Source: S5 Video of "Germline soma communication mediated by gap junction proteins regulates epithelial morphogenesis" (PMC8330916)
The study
The authors study the Drosophila ovary, where each egg chamber is a cyst of 16 germline cells (nurse cells and oocyte) enclosed by a layer of somatic follicle cells. They ask what gap junction proteins do in the shape change of the anterior follicle cells, and use live calcium imaging as one of their tests.

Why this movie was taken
It is the knockdown counterpart of control movies. Zpg (Innexin 4) is a germline gap junction protein. The calcium sensor GCaMP6 (green, brighter when free calcium rises) and zpg RNAi are both driven in nurse cells (T331-Gal4) and anterior follicle cells (c306-Gal4); controls carry UAS-dicer2 instead of the RNAi. Green is overlaid on a Nomarski (transmitted light) image of one egg chamber, single panel. The printed clock runs from 0 to 14:20 (min:s) over 108 frames, so about 8 s per frame. Scale bar 50 µm.

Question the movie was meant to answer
When zpg is knocked down, what does the calcium signal do over time in the germline cells and in the follicle cells?

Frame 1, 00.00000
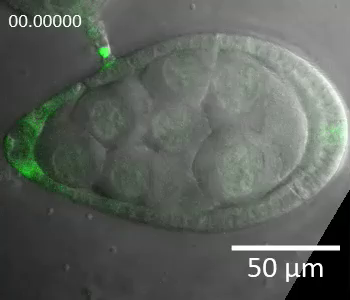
This is a Drosophila egg chamber in which a germline cyst fills the interior and a one-cell-thick follicular epithelium wraps it. The nurse cells, recognisable by their huge nuclei, which are known to be polyploid, make RNA, protein and organelles for the oocyte, which should lie at the posterior end but is hard to delimit here. The epithelium is tall at the posterior and has not become a thin sheet over the anterior nurse cells, so the chamber is probably around stage 8, before the main flattening.

Gap junctions let ions and small molecules pass between cells. Zpg builds such channels in germline membranes, and at this age it sits both between nurse cells and in plaques facing each follicle cell, close to the somatic innexin Inx2 (PMC2631599). The experiment asks whether calcium signals persist, and in which cells, when Zpg is depleted.

At the start, GCaMP6 is strong in the anterior follicle cells, weaker in a posterior patch, and barely above background in the nurse cells, mainly over their nuclei. The two follicle cell patches fit c306 expression at the termini, so brightness here mixes sensor amount with calcium, and only changes over time will separate them. One intensely bright cell or fragment sits in the tissue strand touching the chamber, probably stalk or neighbouring follicle; its high signal could mean raised calcium or damage.

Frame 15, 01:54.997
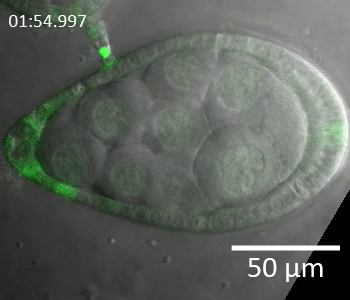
Calcium rises in the anterior follicular epithelium while the germline stays quiet. The rise begins at about 1:30 in a follicle cell on one flank, just behind the already bright corner of the tip; by 1:40 a strip about 20 µm long is bright, which takes in the next cell posteriorly. By 1:55 the anterior cell has lost about a third of its rise, while the posterior one keeps brightening. Sensor expression cannot change that fast, and the rest of the epithelium does not brighten with it, so this is a real calcium transient rather than focus drift.

The order, front cell first and the cell behind it within about ten seconds, suggests spread from one follicle cell to its neighbour, although a shared trigger could look the same. In control follicle cells, calcium waves start in one or two cells, need phospholipase C, which points to IP3-triggered release from the ER, and pass to neighbours through Inx2 (PMC5256874). That route does not need Zpg, so it could still work here.

The nurse cells show no comparable rise and keep their faint GCaMP6 over the nuclei. The posterior patch brightens by about a tenth, small enough for a focus shift.

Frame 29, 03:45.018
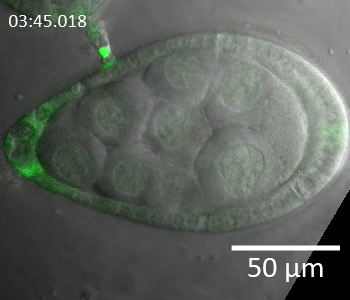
The two flank follicle cells end their calcium rise in different ways. The posterior cell goes on brightening to a peak at about 2:10 to 2:20, then loses most of its GCaMP6 signal within ten seconds, between 2:25 and 2:35, and is close to rest by 2:50; it was above half its peak for less than a minute. The anterior cell, which fired first, has already dropped to about half of its peak by 2:00, but then fades slowly and is still about a quarter of its rise above rest at 3:45. Such falls usually mean that release has stopped and pumps are moving calcium back into the ER (SERCA) or out of the cell. The sharp end in one cell beside a slow tail in the other suggests that each cell shuts off and clears its own calcium, rather than the two acting as one compartment.

The signal does not pass to the next posterior cell, so any spread ended after one step, though c306-driven sensor may be too scarce there to report it.

The cell at the corner of the tip stays bright, from either more sensor or sustained calcium. The nurse cells remain flat, with no germline response during or after the pulse.

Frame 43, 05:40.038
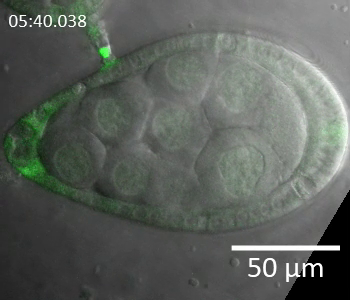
The egg chamber returns to rest over this interval: no follicle cell or nurse cell starts a new calcium transient. The anterior of the two flank cells finishes its slow recovery, its GCaMP6 falling from about a quarter of its rise at 3:45 to within a tenth of its resting level at 5:40, so clearing calcium took this cell about four minutes. Its posterior neighbour does not fire again in the nearly three minutes after its own recovery, so the event looks sporadic rather than part of a fast, regular oscillation. A refractory period is possible, since in many cells IP3 receptors must recover and ER stores refill; or no new trigger has arrived.

The anterior tip cells, including the bright corner cell, hold a nearly constant GCaMP6 level. This favours high c306-driven sensor expression over ongoing signalling, though steady raised calcium would look the same. The bright cell in the tissue strand is equally constant, with no sign of its signal entering the chamber.

The nurse cells remain faint and flat, so their sensor gives no evidence of calcium transients so far.

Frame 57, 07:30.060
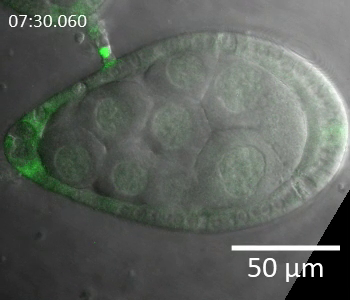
The egg chamber stays at rest: neither the follicle cells nor the nurse cells show a calcium transient between 5:40 and 7:30. The follicle cell that pulsed early has now been quiet for more than four and a half minutes, so its pulse looks increasingly like an isolated event, well beyond the time most cells need to refill their calcium stores.

The follicle cells on that anterior flank look slightly dimmer by the end, but the change is gradual and small enough for focus drift or bleaching to explain it. The corner cell and the posterior patch hold their levels, again as expected if they simply carry more sensor.

The nurse cells keep their faint GCaMP6 over the nuclei, with no flash in any cell and no wave between cells. Their dim sensor should still reveal a large rise, but small or very brief ones, or events outside this focal plane, could be missed.

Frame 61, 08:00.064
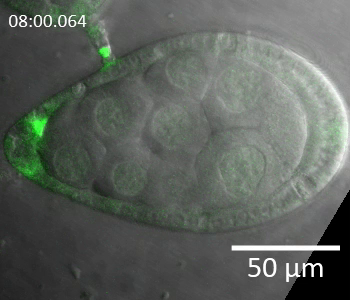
The anterior follicular epithelium fires again: a cell or cell part at the tip, against the nurse cells, sharply raises its calcium. Its GCaMP6 is steady at 7:40, clearly up at 7:45, about three times its resting level by 7:55 and at its peak at 8:00. A jump within about ten seconds fits rapid release from the ER or entry through membrane channels, and is far too fast for new sensor synthesis. Focus varies slightly, but the rest of the tip does not brighten to match.

The signal fills a sharply bounded wedge, about 8 by 6 µm, on the germline-facing, apical side, and the wedge does not widen between 7:55 and 8:00. It is probably confined by the cell's borders, though it could be a subcellular apical rise. The adjacent nurse cell stays flat, so no calcium wave visibly crosses into the germline.

My view of the first pulse as isolated now needs correcting: follicle cells still produce sporadic transients under this knockdown, minutes apart.

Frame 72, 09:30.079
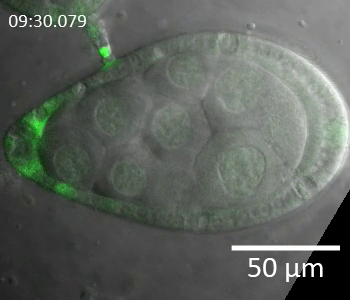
The tip cell is clearing its calcium slowly when a flank follicle cell fires. GCaMP6 in the tip wedge falls steadily from its peak at 8:00, without levelling off, and at 9:30 it still keeps about 60% of its rise. A rise within ten seconds followed by a decay over minutes fits a brief burst of release followed by slow pumping, or release that tapers off.

The flank cell matches its neighbours at 9:20 and is bright ten seconds later, over an oval patch about 8 to 9 µm long. It is the same cell that held the long bright phase of the first pulse: the patch has the same borders. It therefore can fire again, nearly eight minutes after it first did. This time the cell in front of it does not fire first, so its calcium need not come from that neighbour.

The cell just behind the wedge, on the opposite flank, brightens by about a fifth from 8:40. That could be a weak calcium rise following the wedge, but it is too small to call spread. No travelling rise joins the wedge to the flank cell, and the gap is 90 seconds, so the flank cell probably had its own trigger.

The nurse cells beside both active sites stay flat, so neither transient evokes a visible germline response.

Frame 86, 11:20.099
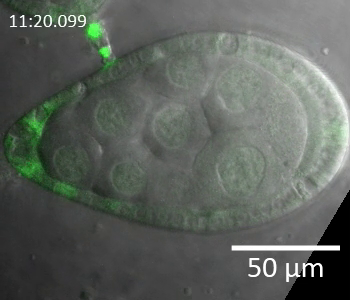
A cell in the strand outside the chamber, probably stalk, abruptly raises its calcium. GCaMP6 there is dim through 11:05 and intense by 11:15 across a rounded body about 7 µm wide. Its constantly bright neighbour does not change, so a focus shift is unlikely. Such a strong rise could be a signalling transient or calcium flooding through a damaged membrane; recovery would favour signalling. The signal has not entered the chamber's epithelium.

Two follicle cells are still clearing calcium. The flank cell stays near its peak until about 10:10 and at 11:20 still keeps about 60% of its rise, so in the same cell this pulse is far longer than the first; release may be prolonged or clearance slower. The tip wedge goes on falling smoothly and keeps about a quarter of its rise at 11:20, more than three minutes after it fired, so its lasting brightness was mostly incomplete recovery.

About 20 µm behind the flank cell, a small patch of epithelium brightens by roughly a quarter from 10:40. Its transmitted-light image changes at the same time, so a small movement or focus change may explain this, and it is too weak to call spread.

The nurse cells remain flat.

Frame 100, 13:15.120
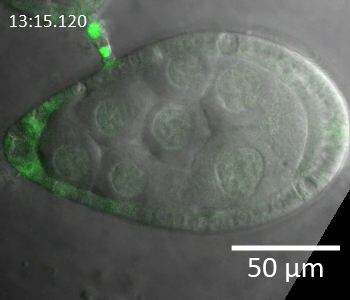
The two follicle cells that fired are finishing their slow recovery, and no new transient starts in the epithelium. GCaMP6 in the flank cell fades smoothly, passing half of its rise at about 11:50 and keeping under a tenth by 13:00 to 13:15. The pulse therefore lasted over three and a half minutes, against about one minute for the first pulse of this same cell, so the duration of release or the rate of clearance differs from one event to the next. The tip wedge is also within a tenth of its resting level by 13:15, after more than five minutes. The small patch posterior to the flank cell stops brightening by about 11:45 and then holds, with a dimmer stretch of epithelium between them; this looks like a shift of focus or tissue rather than calcium passed from the flank cell, though a weak rise cannot be excluded.

The strand cell that fired at 11:15 stays intense for two minutes without clear recovery. This leans toward sustained calcium entry, perhaps through a damaged membrane, though a prolonged signal remains possible. The chamber's epithelium near the strand shows no spreading rise.

The nurse cells stay faint and flat, so follicle cell activity still has no visible germline counterpart under this knockdown.

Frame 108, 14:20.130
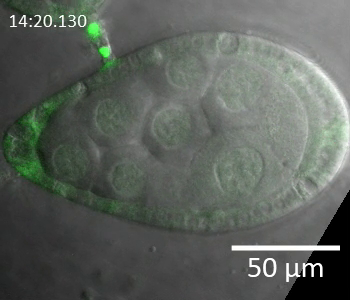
The egg chamber ends the recording at rest: no follicle cell or nurse cell starts a calcium transient in this last minute. GCaMP6 in the wedge that fired at 7:55 is back at its level before firing by about 13:45, so its recovery took nearly six minutes, and the flank cell is back at rest as well. The return of both cells to their starting level argues for a reversible signal rather than injury.

The strand cell is still intense three minutes after its abrupt rise. This adds to the case for lasting calcium entry over a reversible signal, though its saturated signal could hide a partial fall. The adjoining epithelium does not follow it.

Over the whole movie, anterior follicle cells fired three unevenly timed events, two of which included the same flank cell, while no nurse cell visibly responded. Follicle cells therefore can still raise calcium under zpg knockdown. Whether the knockdown makes such events rarer, or silences the germline, depends on the controls and on how completely Zpg was removed, neither of which is shown here.

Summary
The egg chamber joins two tissues: nurse cells that supply the oocyte, and a follicular epithelium around them. Gap junctions can couple these cells; Zpg builds germline channels, including towards the follicle cells. With zpg RNAi driven in both tissues, anterior follicle cells raised calcium in three irregular events. At 1:30 a flank cell fired and the next cell posteriorly followed within about ten seconds; the second cell peaked near 2:15 and recovered by 2:50, while the first faded over about four minutes. At 7:55 a cell or cell part at the tip fired, was still at half its rise near 10:00 and recovered by about 13:45. At 9:30 the flank cell of the first event fired again, alone, and recovered over more than three and a half minutes. Spread reached at most one neighbour, so the triggers were probably local, followed by pump-driven clearance. Nurse cells kept a faint, flat signal, mainly over their nuclei. In the strand outside, one cell stayed bright throughout and another rose abruptly at 11:15 and remained bright to 14:20.

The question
Mostly answered for this chamber. Nurse cells show no visible calcium transient or wave, while anterior follicle cells show three sporadic, local events (from 1:30, 7:55 and 9:30; see 1:55, 8:00 and 9:30). In the two control movies with the same drivers, nurse cells fire repeatedly, many reaching two to three times their resting signal, and some rises appear in one nurse cell after another; here none rises above the noise. This fits a need for Zpg in germline calcium activity. The limits are real: nurse cell GCaMP6 is also much dimmer at rest here than in the controls, which could mean lower calcium, less sensor or different display settings, so small, brief or out-of-plane events could be missed. Constant brightness at the tip corner and posterior probably reflects more c306-driven sensor. Whether follicle cells fire less often than in controls needs more chambers, and the extent of Zpg removal is not shown.

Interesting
1. The same flank cell fires twice, nearly eight minutes apart, above half its peak for under a minute the first time and over two minutes the second. Only the first time did the cell in front fire before it. Release duration or clearance therefore varies between events in one cell. I am confident of the difference, unsure of the cause. Ratiometric imaging, with IP3 receptor, SERCA or Inx2 knockdown in follicle cells, would test it; in other work follicle cell calcium waves need phospholipase C and Inx2 (PMC5256874).

2. A strand cell rises abruptly at 11:15 near one already bright, and neither recovers. Dying cells flooding with calcium is my leading guess, with moderate confidence; a prolonged stalk cell signal is possible. A membrane-impermeant dye and a caspase reporter would help decide.

3. A follicle cell on the flank opposite the firing flank cell rounds up, its curved outline showing from about 3:00 and closing into a circle about 9 µm wide by about 9:30, without a GCaMP6 rise, though sensor may be absent there. A follicle cell also rounds up in a movie without zpg RNAi (S4), so the knockdown is probably not the cause. It could be swelling or dying in culture; division is unlikely, since follicle cells normally stop dividing before this stage. Focus change contributes, so confidence is low. Z-stacks with membrane and DNA markers would tell.

